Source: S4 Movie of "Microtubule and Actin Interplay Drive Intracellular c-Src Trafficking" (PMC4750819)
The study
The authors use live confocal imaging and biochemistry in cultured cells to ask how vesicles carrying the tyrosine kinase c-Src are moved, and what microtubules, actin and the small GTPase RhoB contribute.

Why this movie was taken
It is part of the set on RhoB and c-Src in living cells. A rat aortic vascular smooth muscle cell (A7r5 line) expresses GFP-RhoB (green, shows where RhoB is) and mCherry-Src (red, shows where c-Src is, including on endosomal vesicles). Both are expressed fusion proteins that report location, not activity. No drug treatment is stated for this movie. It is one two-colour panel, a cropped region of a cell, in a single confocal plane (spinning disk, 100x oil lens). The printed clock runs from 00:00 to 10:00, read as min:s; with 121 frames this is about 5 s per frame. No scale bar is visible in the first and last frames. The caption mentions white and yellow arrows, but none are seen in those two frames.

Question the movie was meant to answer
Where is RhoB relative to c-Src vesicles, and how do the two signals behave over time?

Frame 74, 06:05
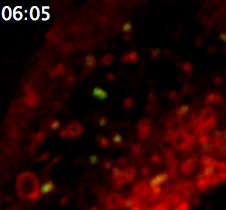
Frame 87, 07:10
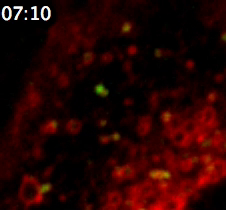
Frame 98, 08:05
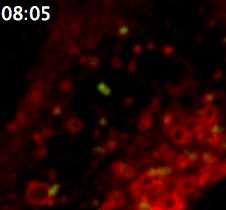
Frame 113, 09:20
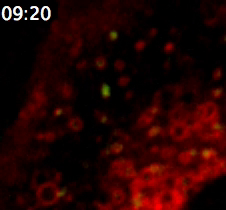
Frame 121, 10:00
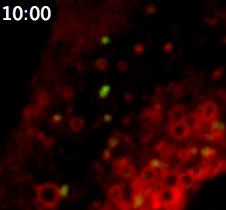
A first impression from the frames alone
Faint RhoB signal appears inside some Src-rimmed lumens but not others. Seen: late in the movie several dark, Src-poor lumens near the pool's lower border contain a weak RhoB signal (for example around 08:15, 08:30, 09:05 and 10:00), while the most open lumen nearby stays dark in both channels. The notes place RhoB only on or beside rims. Established: RhoB is found on late and multivesicular endosomes, and membrane proteins can be sorted into internal vesicles. Inference: RhoB may be inside the lumen on intraluminal membrane that excludes Src, or on membrane just above or below. If internal, it would mean the two lipid-anchored proteins are sorted apart within one endosome.

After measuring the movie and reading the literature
Faint RhoB inside a few Src-rimmed vesicles
In one living cell, 3 of 41 tracked dark centres surrounded by the kinase Src repeatedly hold a faint signal from the protein RhoB, most clearly one isolated vesicle followed for ten minutes, but these vesicles are too small to tell inside from top or bottom surface.

RhoB is thought to ride on the membrane of vesicles that carry the kinase Src, where it would help build the actin that pushes them. The first reader saw faint RhoB inside some hollow Src-rimmed vesicles late in this movie and suggested that the two proteins may be sorted apart within one endosome.

The test that would decide this, a z-stack or super-resolution image with an endosome marker, cannot be run here. What can be measured is where the RhoB signal falls in one plane of one cell.

The faint signal is there, and it is rare. Of 41 tracked dark centres enclosed by Src, 3 show RhoB brighter in the centre than on the rim in 30% or more of frames; the other 38 almost never do. Two are in the Src pool, including the lower-border lumen the reader pointed at, which is best around frames 105-109. The open neighbour stays dark. Red bleed-through is not the source.

For the two pool vesicles chance overlap remains possible. Dark centres as a class contain less RhoB than random places in the pool, and moving the same tracks elsewhere matches their scores in 9% and 15% of cases.

The third is stronger: a single Src ring outside the pool, with almost no RhoB around it, carries RhoB near its centre from the first minutes to the end while it drifts. Averaged over 121 registered frames, Src shows a hole and RhoB does not; 0 of 200 displaced tracks do as well. This removes 'late' and 'lower border' from the claim and makes an unrelated overlying vesicle unlikely for this ring.

Whether RhoB is inside is undecided. The ring's peak radius is about 4 pixels and the smallest spots are 5-8 pixels wide. A RhoB patch on the top or bottom could look the same: a slightly smaller surface shell fits its positions as well as a filled interior, and in the middle third of the movie the centre weighting almost vanishes. I put internal membrane at about 45% for this ring and 35% for the pool lumens.

The source paper describes RhoB on one side of the Src vesicle membrane, and its figures mark only puncta. That RhoB enters intraluminal vesicles is established, including inside Rab7-rimmed vesicles with immuno-EM and by its tail sequence. Only Src as the partner left on the rim would be new, and no other movie pairs the two proteins.

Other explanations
1. RhoB patch on the limiting membrane (the paper's 'one side'), partly above or below the focal plane of a vesicle near the resolution limit: about 35% for the isolated ring, 20% for the pool. For: the paper's description; rim-following green in some frames; the 3.5 px shell fit. Against: a freely wandering surface patch should average to a hole as red does; a patch fixed on the top or bottom would not.
2. A separate RhoB vesicle or tubule above or below: about 40% for the two pool lumens, 15% for the isolated ring. For: faint green spots in the pool prefer red-rich places and dark minima as a class are depleted; displaced tracks match the pool lumens 9% and 15% of the time; signal comes and goes in seconds. Against: 38 of 41 tracked centres almost never show it although they sit in the same cell; 0 of 200 displaced tracks match the isolated ring.
3. Channel misregistration or lag between colours: under 5%. Median red-green peak offset is 0,0 px, but single-spot scatter is about 1.6-1.8 px, which blurs single-frame placement.
4. Bleed-through, compression or clipping: under 5% as the source. The green floor is clipped, so 'dark' lumens only mean below the display floor.
5. Acid dimming of GFP explaining the dark lumens: possible, untested.

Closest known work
Nearest: PMC2780327 (opened, passages): GFP-RhoB clearly inside vesicles delimited by Rab7 in live bovine endothelial cells; patchy inside enlarged lysosomal vesicles; immuno-EM of GFP-RhoB in intraluminal vesicles in control and chloroquine cells; sorting needs ESCRT and lipidation; Rab7, also lipid-anchored, is kept on the limiting membrane (shown after U18666A). Same: RhoB inside, another lipid-anchored protein on the rim. Differs: rim marker is Rab7, not Src; other cell type; EM proof. Left as new, if real: Src as the partner left on the rim, and one vesicle followed for 10 min.
PMC4160200 (opened, passages): the human RhoB lipid-modified tail sends fluorescent proteins into intraluminal vesicles, by live SIM and with CD63. Differs: tail chimeras, no Src in the passages read.
PMC4750819 (source, opened): RhoB on one side of Src vesicle membranes; no lumen.
PMC12152665 (not opened, abstract opening only): Solo, Src and endosomal RhoB; no lumen in what I saw.
Searches for Src kept on the rim while RhoB enters the lumen gave no match.

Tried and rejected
A first tracker seed for the isolated ring was wrong and was replaced. The first displaced-track control for that ring used every third frame for the null; it was rerun with all frames. The 'left' lumen passed the displaced-track test (P=0.02) but its track was not centred on a red hole, so it was dropped. Enrichment of RhoB in lumens as a class was tested and rejected. 'Late only' was rejected by the isolated ring. Red bleed-through, blue cast and a fixed channel shift were tested and not supported. Modelling could not separate a filled interior from a slightly smaller surface shell. The first pixel script failed on an import.

